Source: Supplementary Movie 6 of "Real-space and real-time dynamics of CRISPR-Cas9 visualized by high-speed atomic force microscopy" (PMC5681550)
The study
The authors use high-speed atomic force microscopy (HS-AFM) to film purified, unlabelled Streptococcus pyogenes Cas9, with or without guide RNA, alone and with DNA. There are no cells.

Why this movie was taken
It films Cas9 without guide RNA (apo-Cas9) together with DNA. A 600-bp double-stranded DNA, carrying a 20-nt target site and a TGG PAM about 400 bp from one end, was loosely adsorbed on a mica-supported lipid bilayer in buffer with 2 mM MgCl2. Apo-Cas9 (about 80 nM final) was added during imaging. Colour shows height: dark is low, bright is high; there is no fluorescence. White arrows mark molecules the authors identified as apo-Cas9. The file opens with a title card; the caption describes three representative movies, apparently shown one after another with the clock restarting (not certain). Field 200 × 200 nm, 80 × 80 pixels, 0.15 s per frame, played at real speed; time in seconds is printed at top left.

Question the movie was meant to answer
How, if at all, does apo-Cas9 interact with the DNA, where along it, and how do the molecules behave over time?

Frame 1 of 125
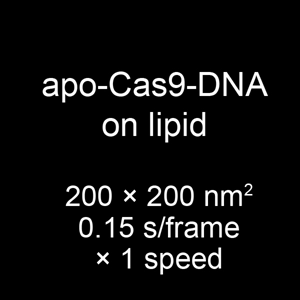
The system is two purified partners: Cas9, a roughly 160 kDa two-lobed nuclease, and a 600-bp double-stranded DNA, about 200 nm long if fully extended. In other work, guide RNA locks Cas9's recognition and nuclease lobes into an ordered complex with a preformed PAM-reading site. That complex samples DNA, pauses at PAMs, melts the adjacent duplex and pairs the guide with the target strand, and this pairing licenses cutting.

Here the guide is missing. Apo-Cas9 has no sequence to match, so it should neither select the 20-nt target, about 135 nm from one DNA end, nor cleave it. It may still bind: positively charged surfaces, including the groove that normally holds RNA, can grip the phosphate backbone. Single-molecule tracking of guide-free, cleavage-dead Cas9 on long DNA saw mostly paused molecules and a sliding minority of about a quarter, and mutating the two PAM-reading arginines sped the sliding, so those residues probably touch DNA even without RNA (PMC8266852). The test is therefore whether molecules attach at scattered sites, slide, hop or stay put. Loose adsorption on the lipid bilayer leaves the DNA some freedom to move, and height should distinguish globular protein from the thinner duplex.

No molecules are visible yet, since this frame is only the title card naming apo-Cas9 and DNA on lipid; their binding state is still unknown.

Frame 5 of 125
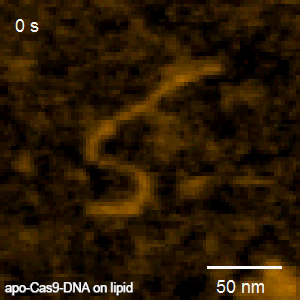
The DNA starts this sequence as an apparently bare, intact duplex. Its traced contour is about 200 nm, matching 600 bp of B-form DNA, and no globular swelling clearly rises from it as a bound 160 kDa protein should. The slightly higher patches along the strand are too modest to call Cas9.

The duplex lies in an S shape with a hairpin-like turn only about 30 nm across, tight for a polymer with a roughly 50 nm persistence length. Thermal bending held by uneven, probably magnesium-assisted contacts with the bilayer could produce this without protein, though movement during the 0.15 s scan may distort the curve.

Low mounds beside the DNA, and a taller body at the field's edge, could be adsorbed apo-Cas9 or bilayer irregularities; none is arrowed. The target cannot be placed, because the two DNA ends look alike and it could lie a third of the way from either. This frame gives a starting state, not yet an interaction.

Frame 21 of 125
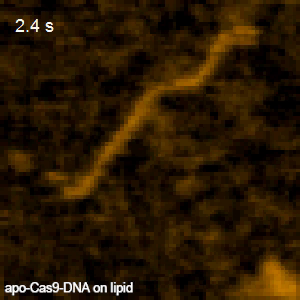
The DNA is still bare, and thermal flexing carries it from a folded S to a mostly extended strand by 2.4 s. The ends move from about 130 to 170 nm apart while the traced contour stays near 170–190 nm, within tracing error, so the duplex is unbending rather than lengthening. The opening is not steady. The S persists until 0.75 s, the lower arm swings outward by 0.9–1.2 s and folds partway back, and at 2.1 and 2.25 s it is tucked into a tight hook again before lying nearly straight one scan later. That wandering fits thermal motion of a polymer whose weak bilayer contacts keep breaking and re-forming, possibly with some push from the scanning tip. Tight hooks that form and open with no protein on the strand also support the earlier view that the first sharp turn needed no bound Cas9.

The brief break at 1.95 s is not cleavage: the strand is continuous there again at 2.1 s, so a segment probably moved while being scanned.

The tall body near the corner and some low mounds stay roughly in place while the DNA moves independently, so they are not riding on it. No Cas9 attachment is visible yet.

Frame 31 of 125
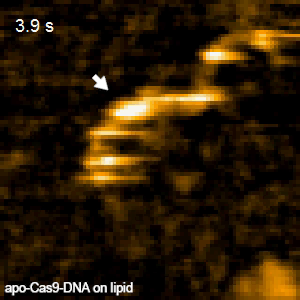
Apo-Cas9 has now reached the DNA and is binding it at several places, mostly briefly. The duplex stays bare through 3.45 s, still flexing, with its lower arm bending into an arc. At 3.6 s an arrowed globule, much taller than duplex, sits on that arm, and two thin tall contacts already lie nearer the middle. At 3.75 s the arrowed contact is over the middle, with others on the lower arm and on the arm beyond the middle. At 3.9 s it lies about 40 nm from its first position, and tall signals run from the lower arm to the far end.

Many of these last only a scan line or two, roughly 2–4 ms. They follow the DNA and largely spare the bilayer. The same strand showed no such height while it was bare and bending sharply, so DNA motion alone does not explain them; they probably report proteins that touch, slide or hop faster than the scan. In other work, guide-free Cas9 in its sliding state diffused at about 0.07 µm²/s (PMC8266852), enough to cover some 145 nm in one 0.15 s scan. One molecule could therefore mark many places, but so could several.

Scattered contacts fit nonspecific binding without guide RNA. The lower tail beyond the globule is poorly resolved, which is not evidence of cutting.

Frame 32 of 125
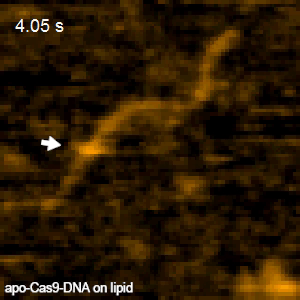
Most of the apo-Cas9 contacts are lost within one 0.15 s scan, leaving a single arrowed body on the DNA. The tall signals at the middle and far arm are gone, and the strand there is back to duplex height. The tall corner body looks much the same, so this is unlikely to be a change of height scale.

The remaining bump sits on the lower arm, about 40 nm (roughly 120 bp) from the previous arrowed position. One protein may have slid or hopped there, or one may have left as another bound; a single frame step cannot distinguish these. It is lower than the earlier globules, perhaps because the scan caught only part of a brief visit.

The bump lies about two-thirds along the strand, where the target could be, but without guide RNA this is probably coincidence. The lower tail is traceable again and the contour remains roughly 180–200 nm, so the contacts left the DNA uncut.

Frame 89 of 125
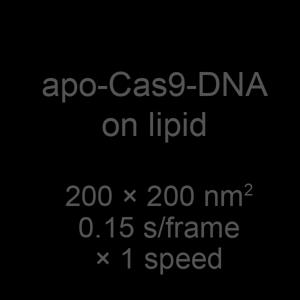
Apo-Cas9 keeps returning to the first DNA before letting go, and then does much the same on a second one. After the near-empty scan at 4.05 s, tall contacts reappear at 4.2 s on both arms and the middle. The arrowed one moves about 65, 25 and 35 nm in successive scans toward the far end by 4.5 s. The strand looks empty at 4.65 s, is occupied again at 4.8 and 4.95 s, and is bare from 5.1 to 6.15 s. A lost contact is thus often regained within a scan or two, by the same protein or another.

The second DNA, an arch about 190 nm long, is bare until 1.05 s. From 1.2 to 3.75 s contacts occupy the crest, both shoulders and the left arm, sometimes far apart in one scan. The arrowed contact repeatedly crosses the arch, yet stays on the hooked left arm at 1.65 and 1.8 s and returns there at 2.55 s. Sliding, short hops or exchange could each do this. Near that end the DNA may be easier to hold, or the hook may let a protein touch two segments; both are guesses.

By 3.9 s it is bare and stays so to 4.5 s. The left arm then opens and keeps swinging, with a contour near 195–200 nm, so the contacts left neither a cut nor a fixed bend. A title card now separates it from what follows.

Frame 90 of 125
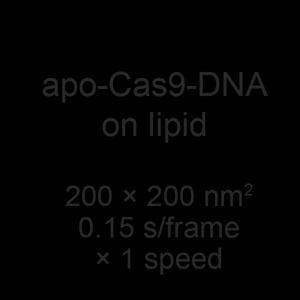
Neither apo-Cas9 nor DNA can be followed over this interval, because the title card is only fading and no height data are shown. The fading says nothing about binding, release or cleavage, so the last evidence remains the second DNA, left bare and uncut after about 2.5 s of moving contacts.

The card again names apo-Cas9 and DNA on lipid with the same field and scan rate, so contacts in any sequence that follows can be compared directly with the first two. If apo-Cas9 holds the DNA without reading its sequence, its contacts should again be scattered and mobile. Repeated stops at one position, or a protein that stays through many scans, would weaken that reading, although with the two DNA ends indistinguishable, position alone could not prove target recognition.

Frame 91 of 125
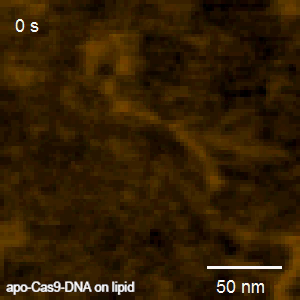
The third sequence opens with what looks like another bare duplex resting on the bilayer, with no arrowed apo-Cas9 and no globule rising clearly above DNA height. Only about 100 nm of the strand stands out, as a gently curved arc, which is half the length expected for 600 bp. That does not show cleavage: fainter ridges continue beyond its lower end toward the field edge, and the missing DNA is probably there, or moving too loosely during the 0.15 s scan to trace well.

The arc's upper end runs into a broad, low patch about 35 nm across. This could be a curled or mobile DNA end, weakly adsorbed protein, or uneven bilayer; its modest height argues against a firmly held Cas9. The slight bump at the arc's lower end is equally unconvincing.

With the clock restarted and a different DNA path, this is best treated as another independent test, starting before any clear binding, as the first two did.

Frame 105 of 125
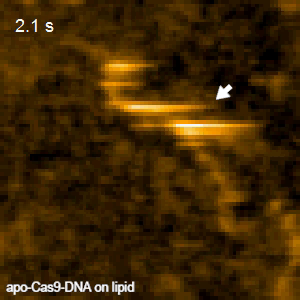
Apo-Cas9 has engaged the third DNA and appears to move along it rather than hold one site. After a bare start, a single arrowed globule sits on the lower part of the arc at 0.6 s. It lies farther toward the hooked arm at 0.75 and 0.9 s, roughly 50–55 nm away in two scans. It stays near there as a compact, tall body at 1.05 s, then is about 25 nm back by 1.2 s. One contact per scan, displaced in modest steps along the strand, is what sliding or short hops of one protein should look like, though exchange cannot be excluded.

At 1.35 s short, tall contacts extend along much of the strand, and at 1.5 s they are only on the hook. None is seen at 1.65 s; they return on the hook at 1.8 s, reach mid-arc at 1.95 s and cover both at 2.1 s. Successive scan lines are about 2 ms apart, so one fast protein could appear at several places in one scan; several molecules could do the same. The contacts begin along the DNA's path, while their one-sided tails are probably tip-feedback lag. This mobility fits nonspecific binding without guide RNA.

The earlier broad patch was probably the mobile hooked arm. The DNA is traceable for roughly 175–180 nm, so it appears uncut.

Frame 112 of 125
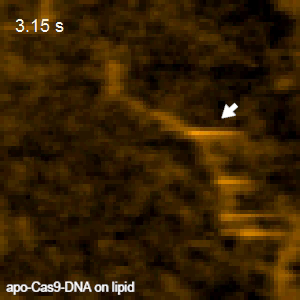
Apo-Cas9 stays engaged with this DNA but keeps moving along it, and contacts now reach the lower arm's far part as well. From 2.25 to 3 s the arrowed contact wanders within roughly 45 nm, from just beyond the upper bend to mid-arc, reversing direction. At 3 s tall signals stretch from the bend to mid-arc, and by 3.15 s the arrowed contact is about 60 nm (some 175 bp) farther along. A protein sliding or hopping during the scan would leave such a trail, but several proteins, or a tip push, could also do so.

The lower-arm contacts come and go: present at 2.25 and 2.4 s, absent at 2.55 s, back at 2.7 s, absent at 2.85 s and present again at 3 and 3.15 s. Recurring in the same scans as an upper contact over 100 nm away, they may report a second apo-Cas9. The tip takes about 70 ms to pass between the two places, however, and guide-free Cas9 in its sliding state could cover about 100 nm in that time (PMC8266852), so one fast protein remains possible.

The arrowed protein revisits the bend without staying there through many scans, which still favours nonspecific holding over recognition. The DNA's hooked end opens, and the strand remains traceable, with no sign of cutting.

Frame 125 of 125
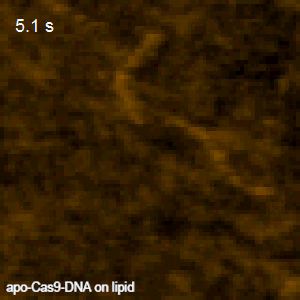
Apo-Cas9 keeps shuttling along the DNA, then lets go, leaving a bare duplex. The arrowed contact is back at the upper bend by 3.3 s, while tall contacts also mark mid-arc and the lower end. It lies some 75 nm down the strand at 3.75 s and by 4.05–4.2 s is again a tall globule near the bend, with separate contacts on the hooked arm at 4.2 s. The lower-end contact seen at 3.3 and 3.45 s is gone at 3.6 s. At 4.35 s the bend is empty and the only contact, arrowed but just one or two scan lines thick, is near the lower end, almost 100 nm away. One protein may have run down the strand and left near its end, or the first may have detached while another touched. By 4.5 s no globule remains, and the DNA stays bare through 5.1 s.

Repeated returns near the bend could mean the DNA is more accessible there, but no long hold suggests recognition. As with the earlier DNAs, release is probably the failure of a few weak contacts, possibly helped by the tip.

The gap below the bend at 5.1 s probably reflects DNA movement during scanning: the strand was continuous at 4.95 s and its two sides still line up. Without a later scan, that cannot be checked.

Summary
Without guide RNA, Cas9 cannot pair with a target, though other work shows it binds DNA nonspecifically and can pause or slide on it (PMC8266852). Three sequences follow one course: a bare 600-bp duplex, a bout of mobile contacts, then bare DNA again. In the first, the duplex flexed alone until 3.45 s, carried contacts from 3.6 to 4.95 s and was bare from 5.1 to 6.15 s. In the second, an arched duplex carried contacts from 1.2 to 3.75 s at its crest, shoulders and hooked arm, and was bare from 3.9 s. In the third, contacts from 0.6 to 4.35 s shifted by tens of nanometres, often near the upper bend; the last touched near the lower end, and the DNA was bare by 4.5 s. Contours stayed near full length, about 170–200 nm within tracing error. The gap at 5.1 s in the third is probably DNA motion during the scan, not a cut.

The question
Apo-Cas9 binds DNA reversibly at scattered positions, usually changes place between 0.15 s scans, and leaves without evident cleavage. Bouts of contact spanned about 1.4, 2.6 and 3.8 s, each broken by a scan in which the strand looked empty or nearly so (4.65, 2.1 and 1.65 s), so they need not be one molecule. Tall contacts are not a property of bare DNA: none appears in the paper's DNA-alone movie or in the bare stretches here. With guide RNA, in the first clip of Supplementary Movie 7, a compact globule keeps its place on the DNA for over 6 s.

The movie cannot separate sliding from hopping or exchange, nor count proteins in streaked scans. The DNA ends look alike, so the target cannot be placed. Three chosen clips are too few for rates, and bare starts and ends may reflect how they were cut.

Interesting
First, some places are revisited: the upper bend of the third DNA, and the hooked arm of the second (1.35, 1.65–1.8 and 2.55 s). Bent or raised DNA, or two segments lying close, may be easier to grip; chance or local sequence, including PAMs, could also explain it. Confidence is low. Mark one DNA end and map many visits on straight, bent and PAM-free DNA.

Second, several sites light up in one scan and empty together (3.9–4.05 s in the first sequence). The sliding rate reported for guide-free Cas9, about 0.07 µm²/s (PMC8266852), would carry one protein some 145 nm per scan, so one molecule could suffice; several proteins or tip effects could look similar. The third DNA's single contact at 0.6–1.2 s moves in modest steps, a better case for one molecule. Confidence is moderate that contacts are brief, low on their number. Follow singly labelled Cas9 by fast fluorescence, and vary protein concentration.

Third, all three DNAs became bare despite about 80 nM protein, unlike the tight binding reported on DNA curtains. The bilayer may hide one face of the DNA or compete for protein, or the tip may strip it; high-speed AFM scanning can break even streptavidin–biotin bonds (PMC7496922). Confidence is low to moderate. Compare dwell times across lipid charge, salt, magnesium and scan force, with tip-free measurements.

